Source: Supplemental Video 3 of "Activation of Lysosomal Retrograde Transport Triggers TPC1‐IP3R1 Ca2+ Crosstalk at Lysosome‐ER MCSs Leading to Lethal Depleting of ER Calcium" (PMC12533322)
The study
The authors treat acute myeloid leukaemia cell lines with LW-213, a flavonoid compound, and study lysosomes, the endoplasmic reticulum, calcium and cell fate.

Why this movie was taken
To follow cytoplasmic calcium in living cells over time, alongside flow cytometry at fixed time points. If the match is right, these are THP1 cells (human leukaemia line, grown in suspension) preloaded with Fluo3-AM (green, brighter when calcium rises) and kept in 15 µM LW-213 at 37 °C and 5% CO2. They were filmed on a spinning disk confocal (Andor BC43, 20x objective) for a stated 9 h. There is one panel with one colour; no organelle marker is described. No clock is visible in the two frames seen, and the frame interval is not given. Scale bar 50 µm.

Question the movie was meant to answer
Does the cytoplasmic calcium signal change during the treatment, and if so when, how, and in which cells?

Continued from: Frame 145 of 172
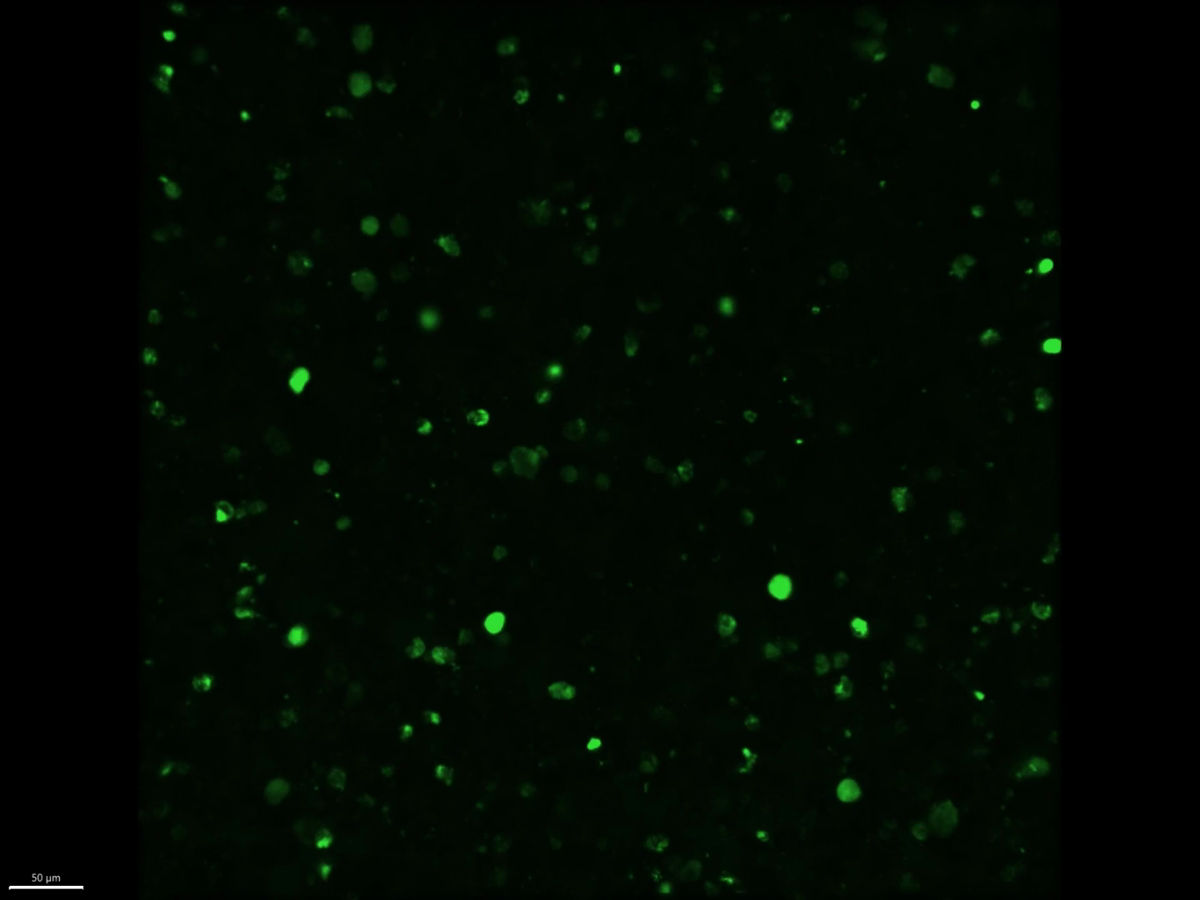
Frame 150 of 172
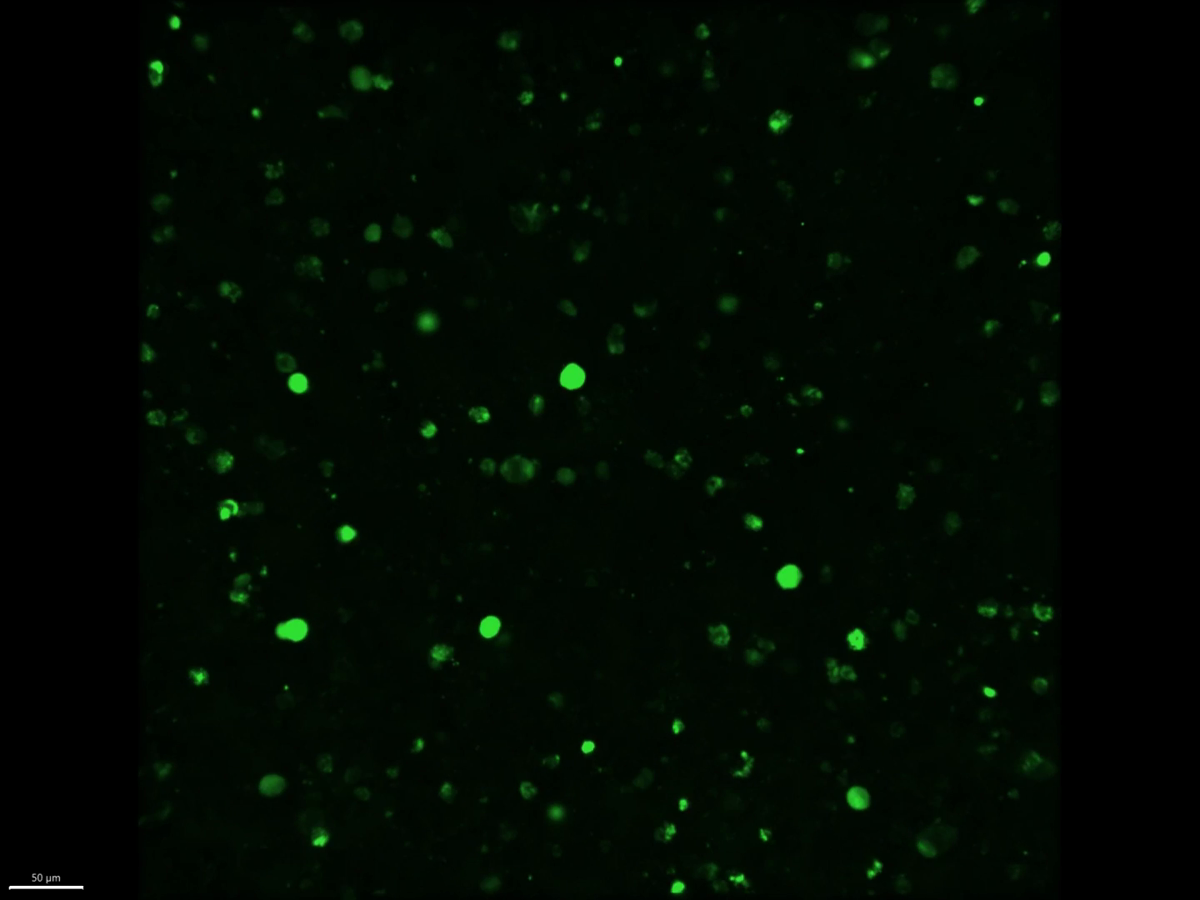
Several more cells reach high Fluo3 signal almost together, at about 7.8 h if 9 h is spread evenly. Near the centre, a small bright body turns dim and blurred at frame 147. A large, intense cell occupies that place by 148 and persists through 150, so the switch took only about 5 minutes. If it is the same cell, calcium has flooded its cytosol and it may have swollen, though refocusing could add to both. In the same step a compact body between the mid-left and lower-left cells turns intense where a dim one lay. The lower-left round cell differs: it had been climbing for hours and reaches its full size and brightness at 147–150, while a dim rounded lobe at its side fills in. That lobe may be a bleb where the membrane has detached from its cortex, or an adjoining cell.

The mid-left cell rounds from its two-lobed shape without dimming, which argues against fragmentation. The first and third cells also stay intense, so sustained overload still does not quickly empty them of dye. These cells now reach the top of the displayed range, so evenness and partial recovery inside them cannot be judged. Failures are more frequent, and nearly half of visible bodies pass a brightness that fewer than a tenth reached at first, which fits individual thresholds crossed against a rising background.

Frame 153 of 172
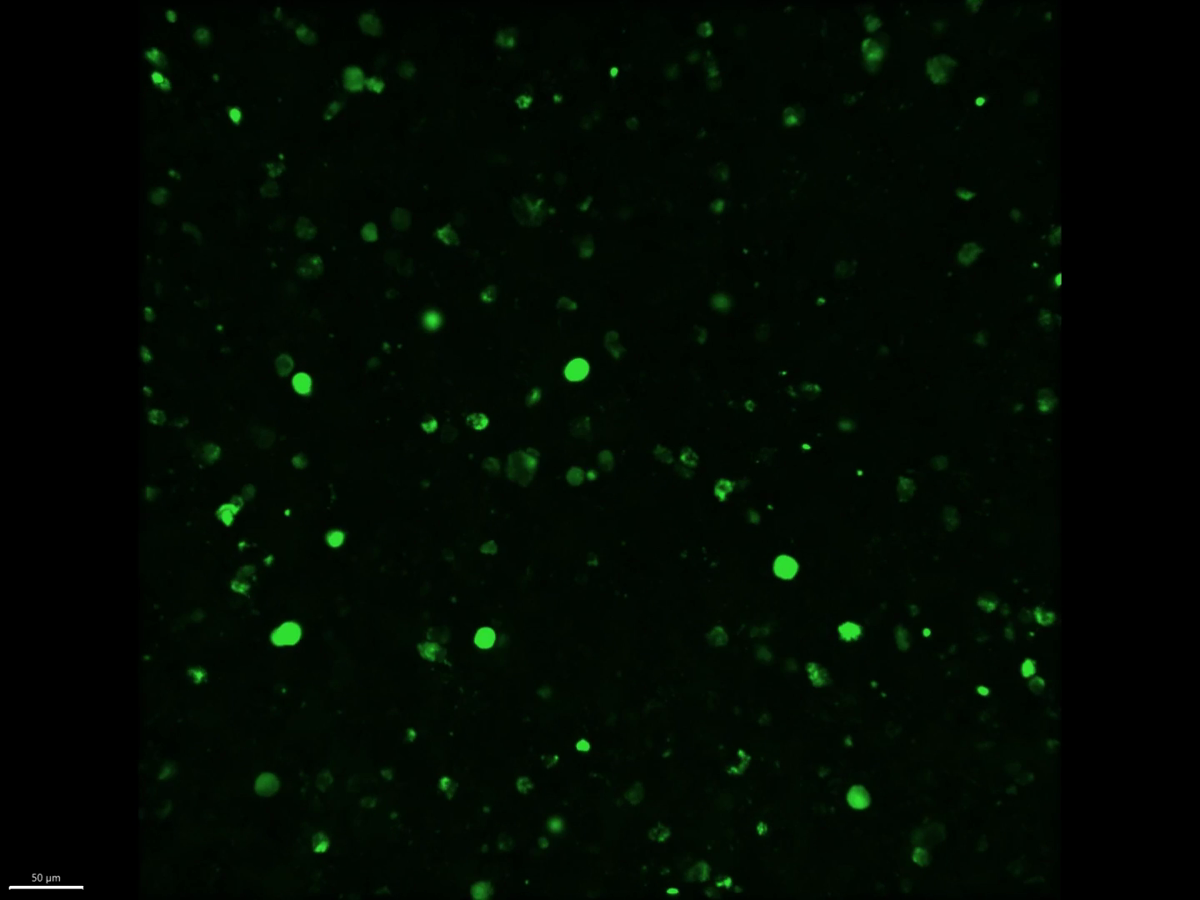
The overloaded cells stay in a high-calcium state, and over these roughly 9 minutes (to about 8 h if 9 h is spread evenly) no further large cell is clearly seen switching to full brightness; one small body toward the upper left turns intense by 153. The five large intense cells keep strong Fluo3 signal, so their membranes still retain dye, although they sit at the top of the displayed range and modest changes would not show. The central one goes from faceted to oval, and the lower-left one's side lobe broadens and blends into the body. That favours a bleb or bulge of the same cell over a separate neighbour, though close contact could look similar.

A smaller cell below and right of the first changes most: its patchy signal fills in by frame 151, and it then keeps a bright, scalloped outline through 153. It may be gaining cytosolic calcium while its cortex blebs, as dying cells often do; shrinkage or refocusing could contribute.

A compact bright body near the right edge appears only at 153 and may have drifted in. The near-simultaneous switches at 147–148 did not start a wave, but moderate brightening goes on elsewhere: about half of visible bodies now pass a brightness that fewer than a tenth reached at the start.

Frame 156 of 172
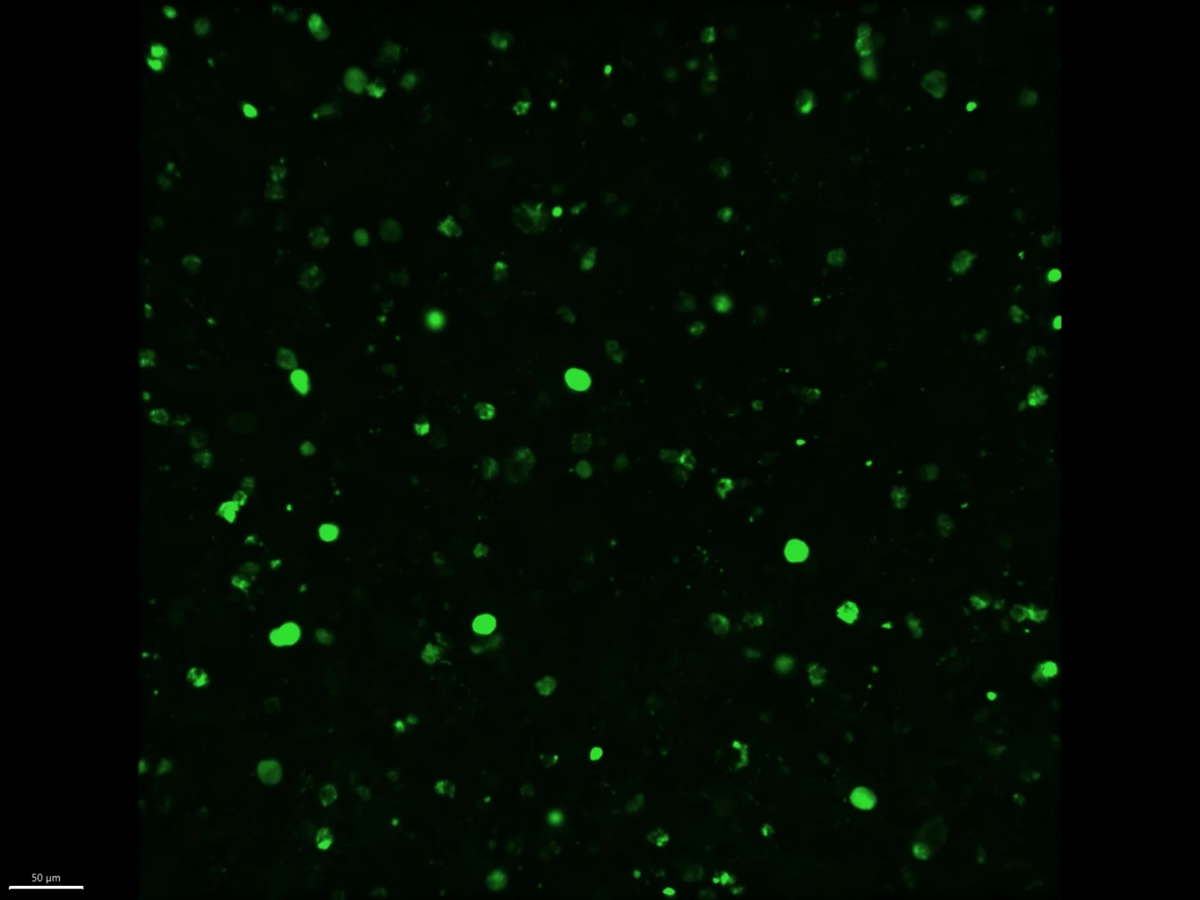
Overload persists without clear abrupt recruitment of another cell over these roughly 9 minutes (to about 8.2 h if 9 h is spread evenly). The established intense cells keep strong Fluo3 signals while their outlines still shift, so calcium stays high and their membranes still hold dye.

The smaller scalloped cell below and right of the first takes a different course. Its edge becomes more jagged at 154–155, as expected if many small blebs push out where the membrane loses its hold on the cortex, and by 156 its signal is dimmer and patchy inside. That cell is probably dying: dye may be leaking out, or vacuoles and condensed regions may be excluding it. Partial calcium recovery or a shifted focal plane is also possible, but its outline remains sharp.

The lower-left cell again shows a waist between two lobes, so a closely attached neighbour is more plausible than I suggested. Many other cells are patchy but brighter than before: among those that can be followed from 134 to 156, the typical signal has risen by nearly half, so the population is drifting upward without a wave.

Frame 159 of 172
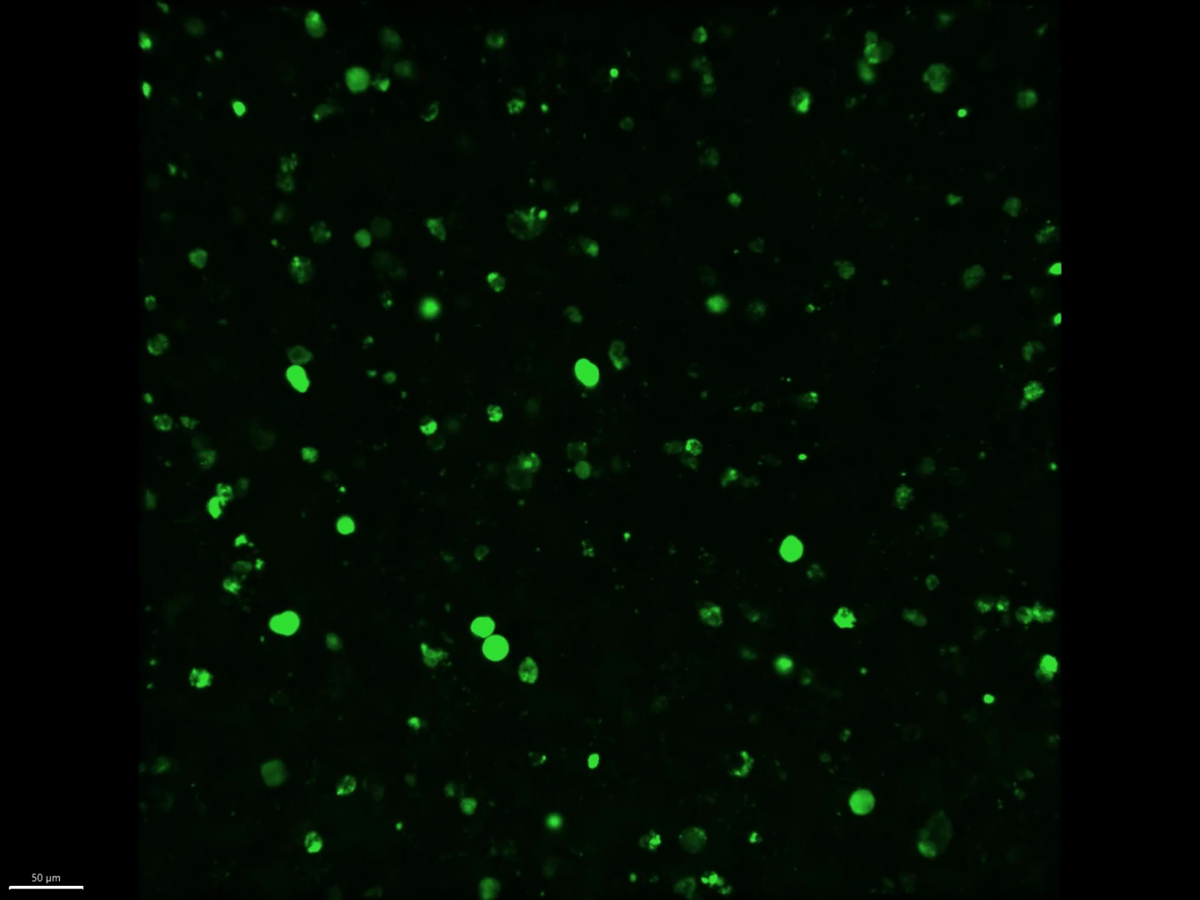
Another cell appears to lose calcium control, directly beside the third cell, at about 8.3 h if 9 h is spread evenly. Only a dim, patchy crescent lies there through frame 157; a hazy brighter patch appears at 158, and a large, round, uniformly intense cell touches the third cell by 159. If it is the same cell, the step took only minutes, as expected when influx or store release outruns the pumps. The haze at 158 means a loaded cell drifting into focus is about equally plausible. Division is unlikely, because the third cell does not shrink. The contact raises the possibility of local spread, but the third cell had been bright for over an hour, and coincidence is simpler.

The scalloped cell looks dim and uneven at 158, then bright and lobed again at 159. That weakens my suggestion of dye leakage and favours blebbing seen at changing focus. The other intense cells keep their dye. Around them, nearly two thirds of visible bodies now pass a brightness that fewer than a tenth reached at the start, most of them patchy rather than evenly filled.

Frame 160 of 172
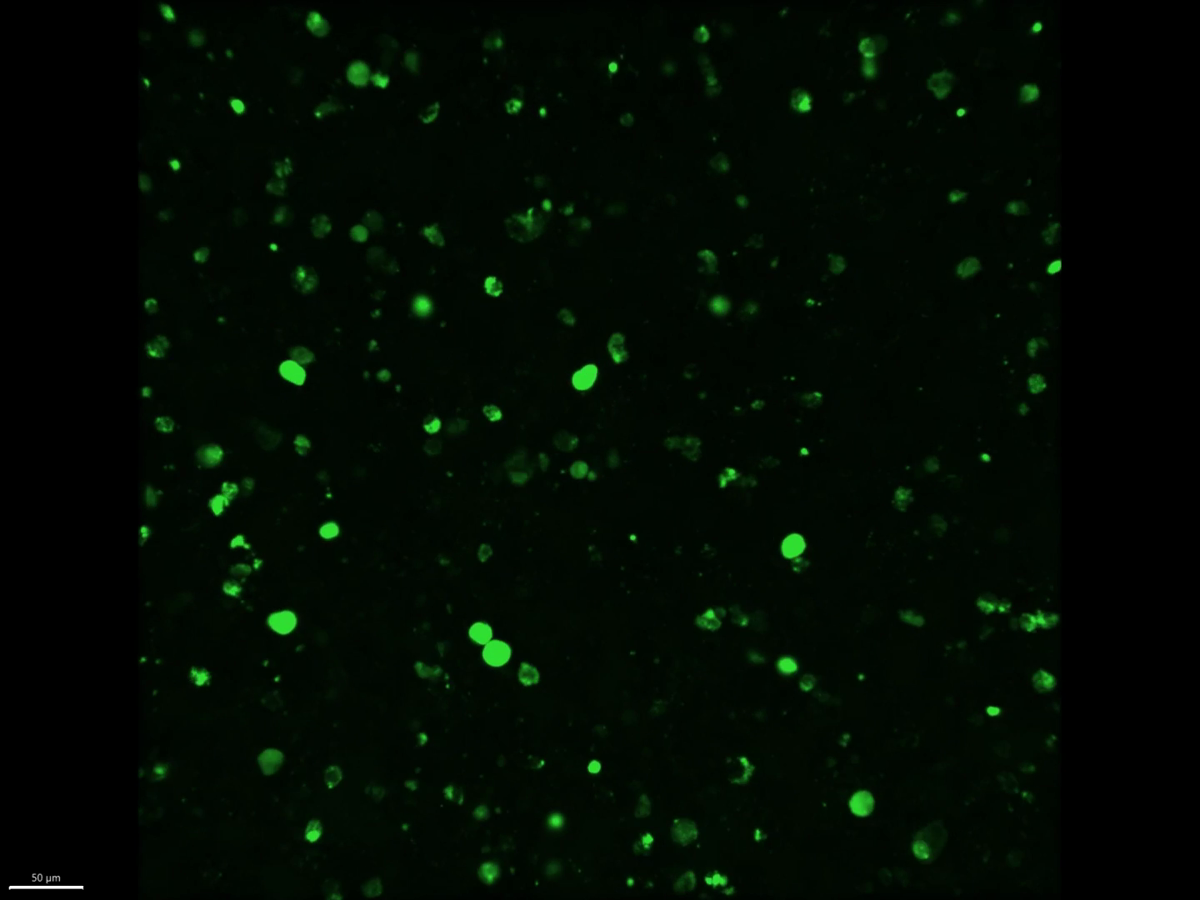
The scalloped, blebbing cell below and right of the first is gone within one image, about 5 minutes if 9 h is spread evenly. It was bright and lobed at 159, and no body remains there at 160. Rupture with sudden dye loss would fit a dying cell whose membrane had been blebbing, but it had already dimmed and returned around 158, so leaving focus or drifting away is about equally likely. A smaller fragmented, patchy body that came into view near the first cell at 159 now touches that cell's edge.

The newly bright cell beside the third stays uniformly intense and in contact with it, now slightly larger. That fits lasting calcium overload, possibly with swelling, but does not exclude a loaded cell that drifted in. The lower-left cell loses its waist and becomes one compact outline, which favours a bulge of a single cell over the attached neighbour I last preferred.

A dim, patchy cell near the left edge looks fuller and brighter but hazy, so its rise is unconfirmed. The other intense cells keep their dye, and many of their neighbours remain moderately bright and patchy.

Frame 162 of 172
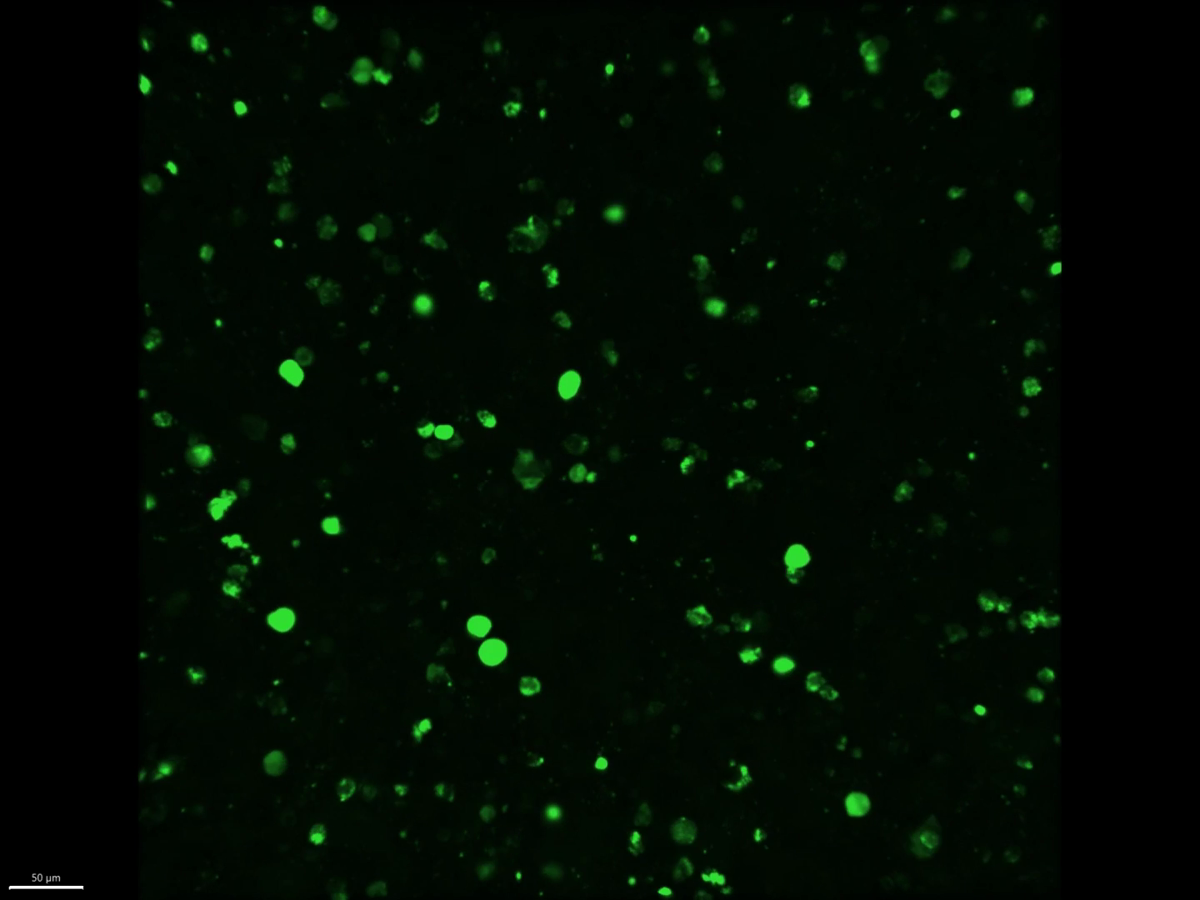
Established calcium overload persists at about 8.5 h, if 9 h is spread evenly. The central cell changes from a two-lobed outline to a smooth oval and shifts about 10 µm without losing its strong Fluo3 signal. Its membrane still holds dye, and relaxation of a bulge or simple turning could explain the new shape. The bright pair below and left of centre now barely touches, suggesting loose contact between two suspended cells; both remain intense, though their calcium elevation need not be linked.

One compact body, left of centre beside a half-bright patchy cell, is intensely bright only at 162. It may be a newly overloaded, shrunken cell, but a dim body persists alongside it, so arrival of an already bright cell is somewhat more likely.

Frame 161 appears to repeat 160, so these changes fall in one step of about 5 minutes. The share of moderately bright, patchy cells holds at about two thirds of visible bodies, with no wave crossing the field.

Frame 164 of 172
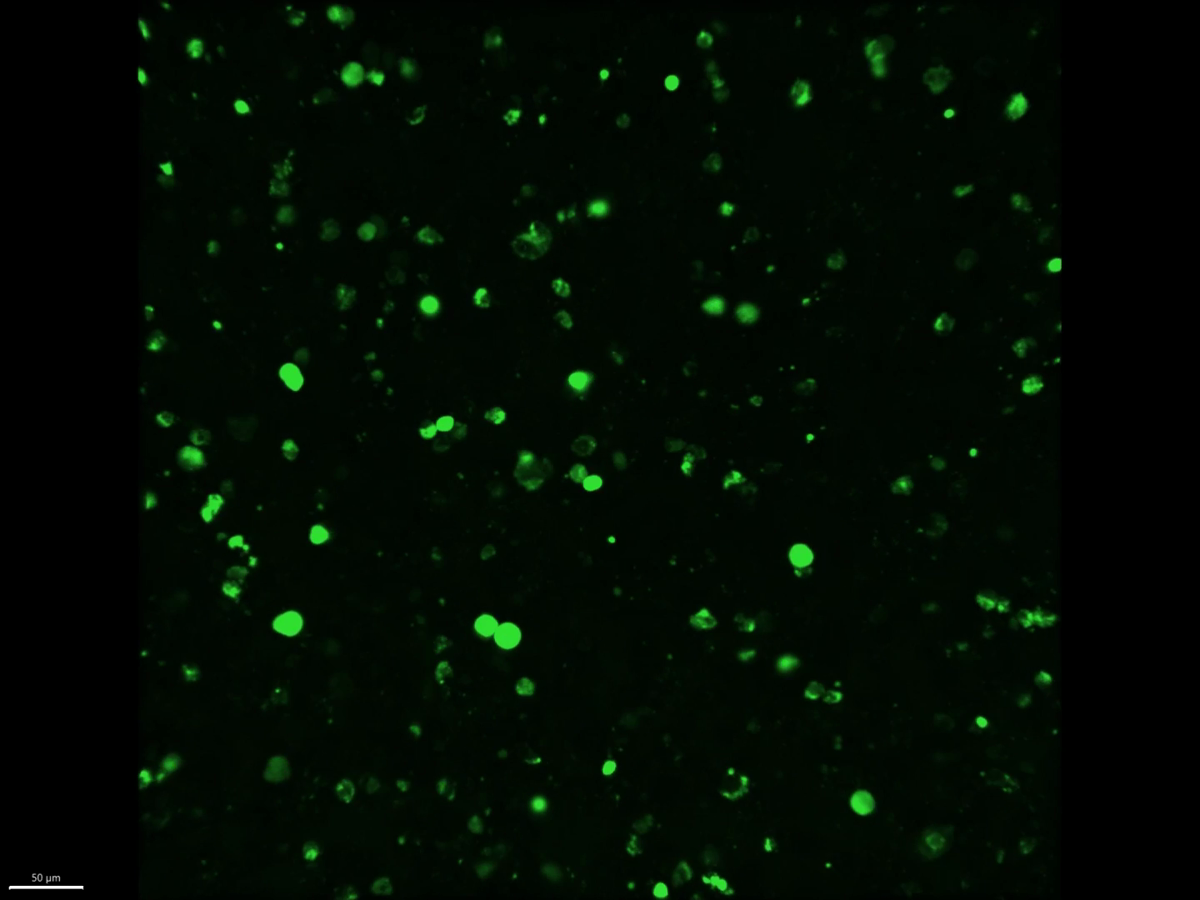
Calcium overload persists in the established cells at about 8.6 h, if 9 h is spread evenly. The first cell is now nearly circular with the small patchy body still at its edge, and the pair below and left of centre touches again with its axis turned. Both of the pair keep intense Fluo3 signals, so loose contact between dye-retaining cells still fits. The central cell now has a smaller bright core with a blurred rim. Leaving focus is the simplest reading, though shrinkage or early dye loss is possible.

The compact body left of centre stays intense, so it was not a one-frame visitor. A similar body now sits against a dim cell just right of centre, where only a small bright fragment lay before. It may be a shrunken cell gaining calcium, but arrival from outside focus is equally plausible, as for another compact body near the top. A dim, patchy cell right of centre also brightens, but hazily, leaving a calcium rise unconfirmed.

Frame 163 appears to repeat 162, so the order of these changes is hidden. Most neighbours are patchy and moderately bright, clearly above their starting level.

